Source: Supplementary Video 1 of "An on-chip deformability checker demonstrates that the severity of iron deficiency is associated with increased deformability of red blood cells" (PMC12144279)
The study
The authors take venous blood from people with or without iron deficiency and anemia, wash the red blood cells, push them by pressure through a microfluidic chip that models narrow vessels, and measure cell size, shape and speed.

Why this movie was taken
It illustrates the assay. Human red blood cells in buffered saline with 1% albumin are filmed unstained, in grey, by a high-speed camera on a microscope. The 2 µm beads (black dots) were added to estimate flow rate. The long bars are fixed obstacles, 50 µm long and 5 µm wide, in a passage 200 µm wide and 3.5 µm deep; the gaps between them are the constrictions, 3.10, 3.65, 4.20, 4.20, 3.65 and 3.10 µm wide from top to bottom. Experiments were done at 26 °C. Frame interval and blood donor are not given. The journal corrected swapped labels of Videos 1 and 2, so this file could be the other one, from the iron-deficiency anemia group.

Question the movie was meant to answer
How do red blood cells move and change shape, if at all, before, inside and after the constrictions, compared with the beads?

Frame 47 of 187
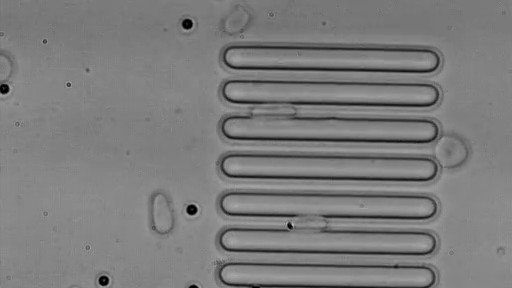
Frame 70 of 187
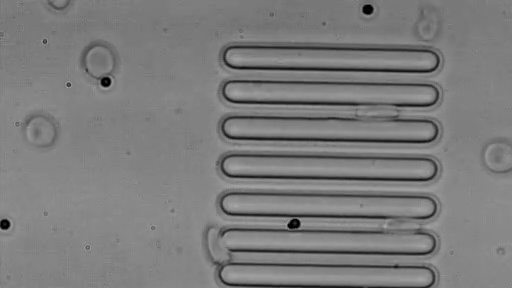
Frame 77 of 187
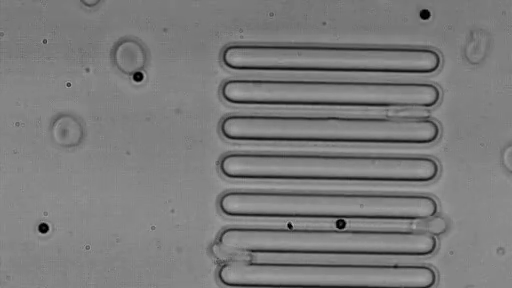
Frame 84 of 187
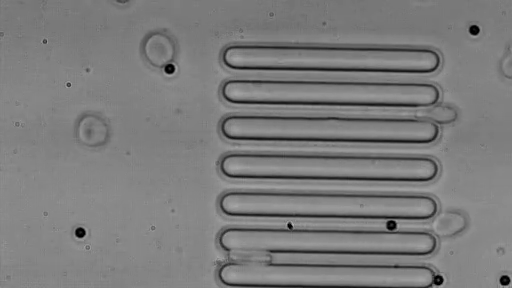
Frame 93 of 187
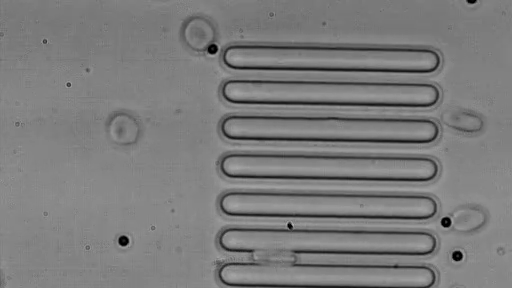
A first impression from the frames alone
Trailing bead speeds up as the red cell ahead leaves the slit, as if the cell had been throttling it. My estimates from the sheets: the bead moves at about 1.35-1.4 µm per frame while the tilted cell is fully inside (59-70), about 1.5 as that cell's front starts to emerge (70-77), and about 1.7 while it clears (77-86). That is a gain of roughly 25% in a straight-walled slit. The tilted cell itself kept a steady speed of about 0.94. Cells in the other gaps did not change speed when neighbouring gaps filled or emptied: the 4.20 µm cell was steady while the tilted cell entered, and the narrow cell was steady after the 4.20 µm cell left. The change therefore seems local to this slit. Inference: with a roughly fixed pressure drop across the array, a single cell adds measurable resistance and its release restores flow. The notes recorded the bead's 1.4-1.8 range but not its timing. The bead could then serve as a single-cell resistance meter, which is a more direct readout than cell speed. Alternative: the bead shifted toward the fast centre of the flow after passing the stationary speck near frame 70.

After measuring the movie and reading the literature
Bead behind exiting blood cell speeds up
In the one case filmed, a small bead behind a red blood cell in a narrow slit sped up by about 28% as the cell left, but a bead in a slit without a cell in the companion movie sped up just as much, so the cell cannot be named as the cause.

The claim rests on one bead behind one cell and could not be repeated; two tests it needed came out against it.

Red cells squeezed through a slit as narrow as a small capillary should act as moving partial plugs. The first reader proposed that a 2 µm bead travelling behind one such cell shows the plug being pulled.

The observation holds, 1 of 1. Tracked in every frame, the bead moves at 1.42 µm per frame while the cell is inside, then climbs smoothly to 1.83, a gain of 28%. There is no step at the speck. The rise begins near frame 69-71, just before the cell's front reaches the bar tips, and peaks near frame 84 as its rear clears them. The gap does not taper, and the bead's sideways shift comes before the ramp. A bypass bead and the cell in the upper gap did not accelerate. The change is local.

The cause is open. Fluid between bead and cell is enclosed, so more flow should push the cell's rear edge faster unless fluid leaks past. The rear edge keeps about 4.1 px per frame until frame 77, while the bead is already some 13% faster; then it slows while the bead keeps gaining. Corner leakage could reconcile this, but was not seen.

The first reader's refuting test is also partly positive. Among six single beads in cell-free gaps of Supplementary Video 2, one sped up 29% with rising contrast, as expected from drift in depth into faster fluid; two slowed by 10-16%; three held their speed. A bead in a slit is not a clean flow gauge. Against this rival, the Video 2 bead gained mainly just after entry whereas ours was flat first, one slowing bead showed no contrast loss, and a cell was leaving the adjacent gap at that time. Depth could not be tested in the main movie, where the bead is saturated.

A third possibility was missed. Another cell straddles the mouth of this gap until about frame 70 and slides into the neighbouring gap in frames 70-84. The steady cell inside argues against it.

I give release of the cell's resistance about 45%, depth drift 40%, the inlet cell 12%.

The paper measures beads only outside the gaps. Its 2016 forerunner, the nearest paper opened, already attributes slow transit to resistance and uses bypasses to stabilise pressure. The physics is expected; only the readout was not found in nine searches. A resistance meter would need many trailing beads at known depth.

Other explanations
(a) Bead drifts in depth into faster fluid: about 40%. FOR: the Video 2 bead that gained 29% did so at almost constant lateral position while its contrast rose from 88 to 114; another that slowed from 3.46 to 2.90 lost contrast (106 to 95); the bead/cell speed ratio here rises from about 1.5 to 1.67 with cell speed unchanged. AGAINST: a third Video 2 bead slowed with contrast slightly up (126 to 131); the Video 2 rise was strongest just after entry, not flat first; and a cell was leaving the adjacent gap in frames 5-20, so it is not a perfectly clean control. In the main movie bead darkness and area show no trend, but minimum intensity is 0, so weak. (b) Missed by the first reader: the next cell straddles this gap's mouth in about frames 59-70 and slides into the 3.10 gap in 70-84, unblocking the inlet with the same timing: about 12%. AGAINST: the cell inside neither slows on its arrival nor speeds up on its departure; the same argument counts against the leading explanation. (c) Lateral centring past the speck: about 2% (no step). (d) Global flow change or repeated frames: about 1%.

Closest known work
Nearest: PMC6190329 (opened by passages), the same group's 2016 three-gap checker. Same: cells in constrictions move below fluid speed because of resistance; bypasses keep the pressure drop stable. Differs: flow markers are undeformed cells outside the gaps; in the passages read there is no tracer behind a cell and no recovery at exit. Left as new: only the readout, one in-gap bead trailing one cell, with cause unproven. PMC12144279 (source, opened): cell-wall lubrication resistance; beads outside only. PMC6750893 (opened by passages): red cells raise capillary resistance and redistribute flow, mainly in network simulation; no single-slit tracer. PMC6470855 (opened by passages): simulated cell in a 10 x 3.5 µm channel; cell shape, not flow recovery. PMC8253478 (not opened, abstract): larger particles are kept out of slow near-wall fluid in an empty microchannel, the principle behind rival (a). Nine searches showed no bead-behind-cell resistance measurement; microfluidic manometer papers recalled from memory did not come up and were not checked.

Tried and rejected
Lateral centring (offset timing wrong); tapering gap (width constant); global surge; duplicate frames; step at the speck; depth drift from bead darkness (inconclusive, saturated); beads behind cells in Video 2 (none); a second in-gap bead in the main movie (none among the tracks). The first detection used the wrong rows and missed the bead in the slit; redone in a check.

